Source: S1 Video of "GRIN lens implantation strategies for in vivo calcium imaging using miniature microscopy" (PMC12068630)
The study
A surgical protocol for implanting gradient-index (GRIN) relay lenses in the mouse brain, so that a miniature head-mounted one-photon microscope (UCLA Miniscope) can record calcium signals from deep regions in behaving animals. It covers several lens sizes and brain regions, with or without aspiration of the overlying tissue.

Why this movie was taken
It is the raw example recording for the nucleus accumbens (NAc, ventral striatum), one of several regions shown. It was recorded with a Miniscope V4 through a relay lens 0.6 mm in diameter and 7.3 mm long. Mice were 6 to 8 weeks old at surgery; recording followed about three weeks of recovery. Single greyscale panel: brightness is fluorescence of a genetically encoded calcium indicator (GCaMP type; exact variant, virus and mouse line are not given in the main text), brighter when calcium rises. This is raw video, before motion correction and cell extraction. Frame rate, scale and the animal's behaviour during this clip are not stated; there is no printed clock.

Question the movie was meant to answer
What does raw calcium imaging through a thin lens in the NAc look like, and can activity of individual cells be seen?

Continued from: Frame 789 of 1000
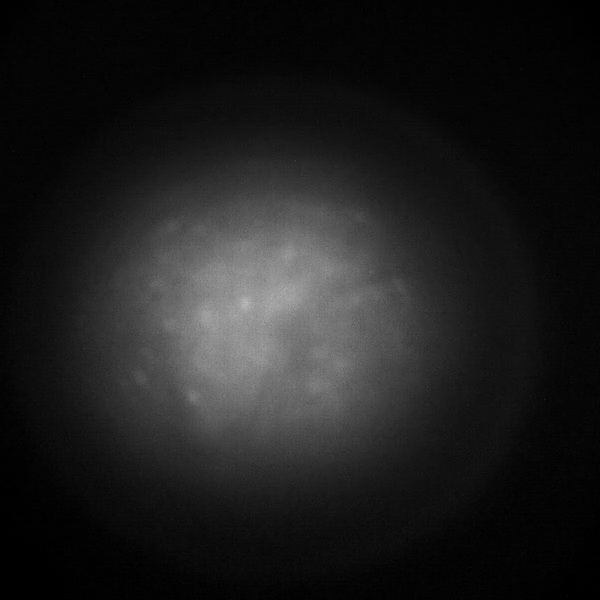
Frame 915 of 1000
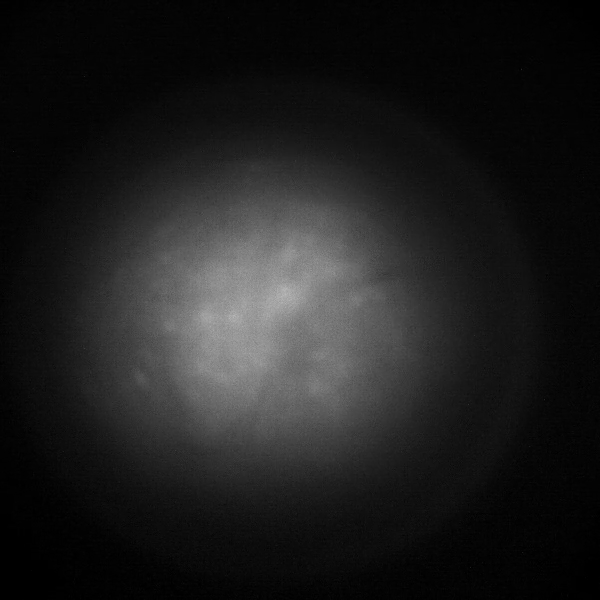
The accumbens neurons hand over activity again: two cells clear their calcium, others rise and fall, and a new pair of sites becomes active at the end. The lead cell beside the central patch and the cell just inward of the edge pair both dim steadily from 789, down to roughly a fifth and a third of their rises by about 852, so calcium clearance has won in both.

Meanwhile another cell in the lower glow starts near 805-811, peaks at about 837 and then slowly fades toward 915, as expected after a burst of spikes. The cell between the central patch and the far border, active near 757, fires a second transient that peaks near 833. A site beyond the lower stretch of the dark band rises from about 880, peaks near 893 and is back near baseline by 915, probably a shorter burst.

By 915 the upper part of the central patch regains a compact core, and a spot that began near 905 appears next to the cell toward the edge pair. It lies more than a soma width from the former lead cell while nearby cells keep their places, so it is probably a different neuron rather than tissue shift. Shared input could drive both sites, but two onsets cannot show it.

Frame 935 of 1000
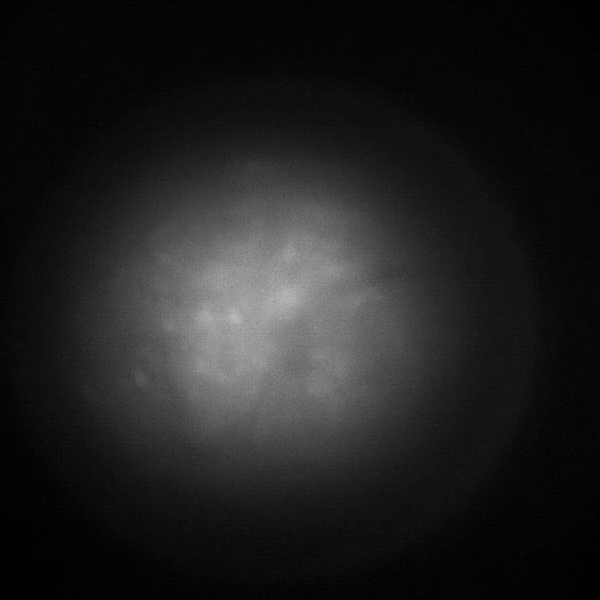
The accumbens neuron that appeared at frame 915 beside the cell toward the edge pair completes its rise and begins to turn over. Its soma gains a sharper, brighter core by about frame 925, is strongest around 929-931 and is already slightly weaker at 935, while the cell next to it changes little. Repeated spikes probably brought calcium in faster than it was cleared, and the turn at the end suggests spiking has slowed.

The central patch changes shape because two parts of it behave differently. The compact core in its upper part peaks near 915 and fades, while the middle and lower parts keep brightening through 935. The patch therefore probably contains at least two cells, one clearing calcium and another still accumulating it, which would explain why the core looks broader. The patches beyond the lower stretch of the dark band stay near baseline.

On the far side of the central patch, a small spot rises slowly from about 925-933, in a place that was active near 315, so it is probably the same cell beginning a transient. These opposing changes within a small area argue against refocusing.

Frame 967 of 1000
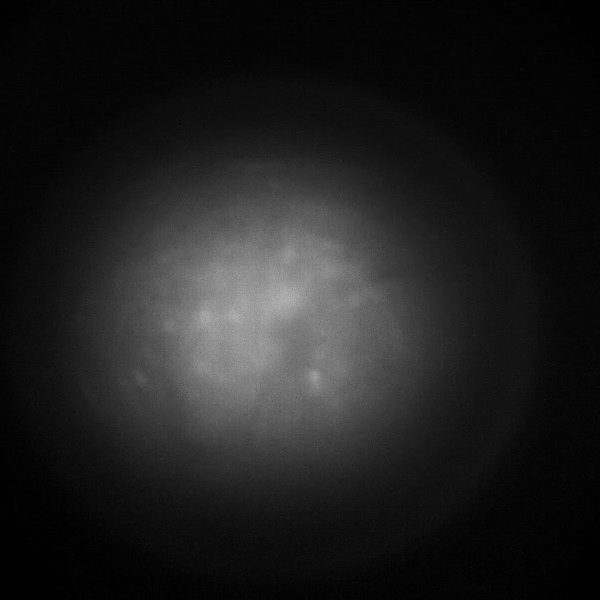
Activity passes from one accumbens neuron to another. Beyond the lower stretch of the dark band, a soma-sized spot begins rising at about frame 939, is distinct by 946-951, and climbs to a compact, bright core at 967. Calcium probably builds up there because repeated spikes keep opening calcium channels faster than the pumps can clear it. The spot coincides with the site that fired near 683, so the same neuron is probably recruited again. It is more than two soma widths from the cell that peaked near 731, and the short signal near 893 was centred slightly to one side, perhaps in an overlapping neighbour.

The cell beside the one toward the edge pair is dimmer at 940 and keeps less than half of its rise by 967, so its transient is clearing.

The central patch brightens to about 949-955 and then starts to fall, and the spot on its far side peaks at about the same time. The overall glow is also high around 941, so neuropil or out-of-focus cells may be active too. The outer edge spot stays steady, so refocusing explains these opposite, gradual changes in separate cells poorly.

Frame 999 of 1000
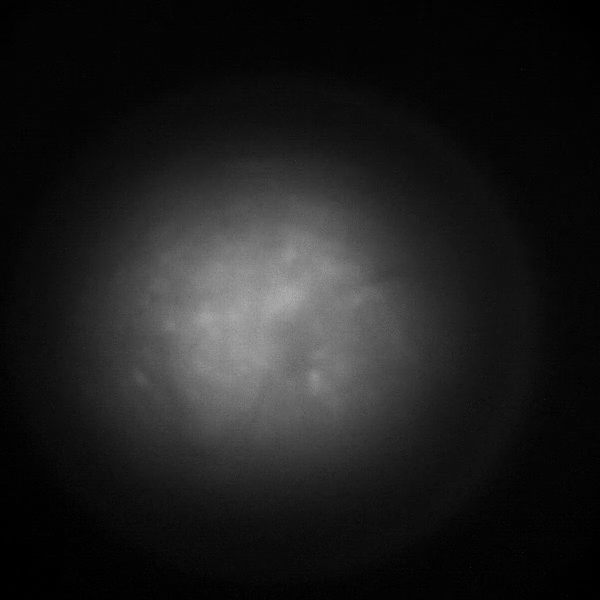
The recording ends with the strongest accumbens cell clearing its calcium while a few weak new transients begin. The cell beyond the lower stretch of the dark band peaks at about frame 975, holds its compact, bright core to about 979, dims from 983 and keeps roughly 60% of its rise at 999. A short plateau followed by gradual decline suggests that its spiking slowed or stopped, so pumps and buffers now outpace calcium entry, while slow release by the indicator stretches the tail.

The spot beside the cell toward the edge pair continues to fade but is still somewhat raised, and the central patch and the spot on its far side dim as well. New signals are smaller: a site in the lower glow near the centre rises from about 981 to 993, and two others, beyond the central patch and toward the outer border, are still rising in the last frames. The quieting is therefore uneven, and turnover continues. The outer edge spot and the dark band keep their contrast, making defocus an unlikely cause.

Across the clip, small sets of cells took turns, probably reflecting sparse, input-driven firing; without behaviour, its meaning stays unknown.

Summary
The nucleus accumbens works here as a sparse network. From other work, about 95% of its neurons are spiny projection neurons that rest near the potassium equilibrium potential (PMC6026590) and fire when excitatory inputs converge. Calcium enters with spikes, the indicator brightens, and pumps and buffers then clear it. In this movie some fifty soma-sized sites brighten at least once, but on average only four or five are above half their own maximum at once. Most rise over about 10-40 frames and fall to half over about 15-65 frames. At least 20 sites recur. The cell toward the edge pair has three bouts, peaking near 117, 425 and 667. A cell at the central patch's edge peaks near 67 and again near 659; one across the dark band near 417 and 647. Beyond the band's lower stretch, one cell peaks near 143, 429 and 731, and a second, two soma widths away, near 683 and 975. A cell inward of the edge pair peaks near 791; the pair's inner member, already fading at the start, never returns. The diffuse glow varies by several percent.

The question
Yes, for many individual sites, within limits. Raw accumbens imaging through the thin lens shows strong diffuse fluorescence, probably from out-of-focus neuropil and cells, with soft soma-sized spots above it. These spots rise faster than they decay and return to the same place, while steady spots such as the outer edge spot hold their contrast to within a few percent and the tissue moves by much less than a soma width. That fits calcium transients and not focus shifts. The central patch remains mixed: its parts change at different times, so it probably holds at least two cells. Weak sites near the border stay uncertain. Firing rates, decay times in seconds, cell types and links to behaviour cannot be determined.

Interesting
1. Recruitment recurs unevenly. The cell toward the edge pair has three long bouts, while others fire once or several short times. In dorsal striatum, neurons held below threshold are engaged in changing subsets with low reliability (PMC11057506). I am confident of the recurrence, less of its cause, which could be stronger input or higher excitability. Demixed traces aligned to behaviour over several sessions would test it.

2. Onsets sometimes bunch: about six cells begin at 135-143 and about eight sites at 637-647, while the group at 747-761 is no tighter than chance. Confidence in a shared input is low, since even the tightest bunches are near the limit of chance, and out-of-focus signal can create false correlations in striatal imaging (PMC11057506). Compare coactivity with time-shuffled traces over longer recordings, then silence individual inputs.

3. The outer edge spot and a small spot on the central patch's far side persist throughout. They could be strongly expressing resting cells, tonically active interneurons, or stressed cells with high calcium. I am confident they persist, not of their identity. A calcium-insensitive second fluorophore would separate expression from calcium, and cell-type labelling with later histology would check identity and health.

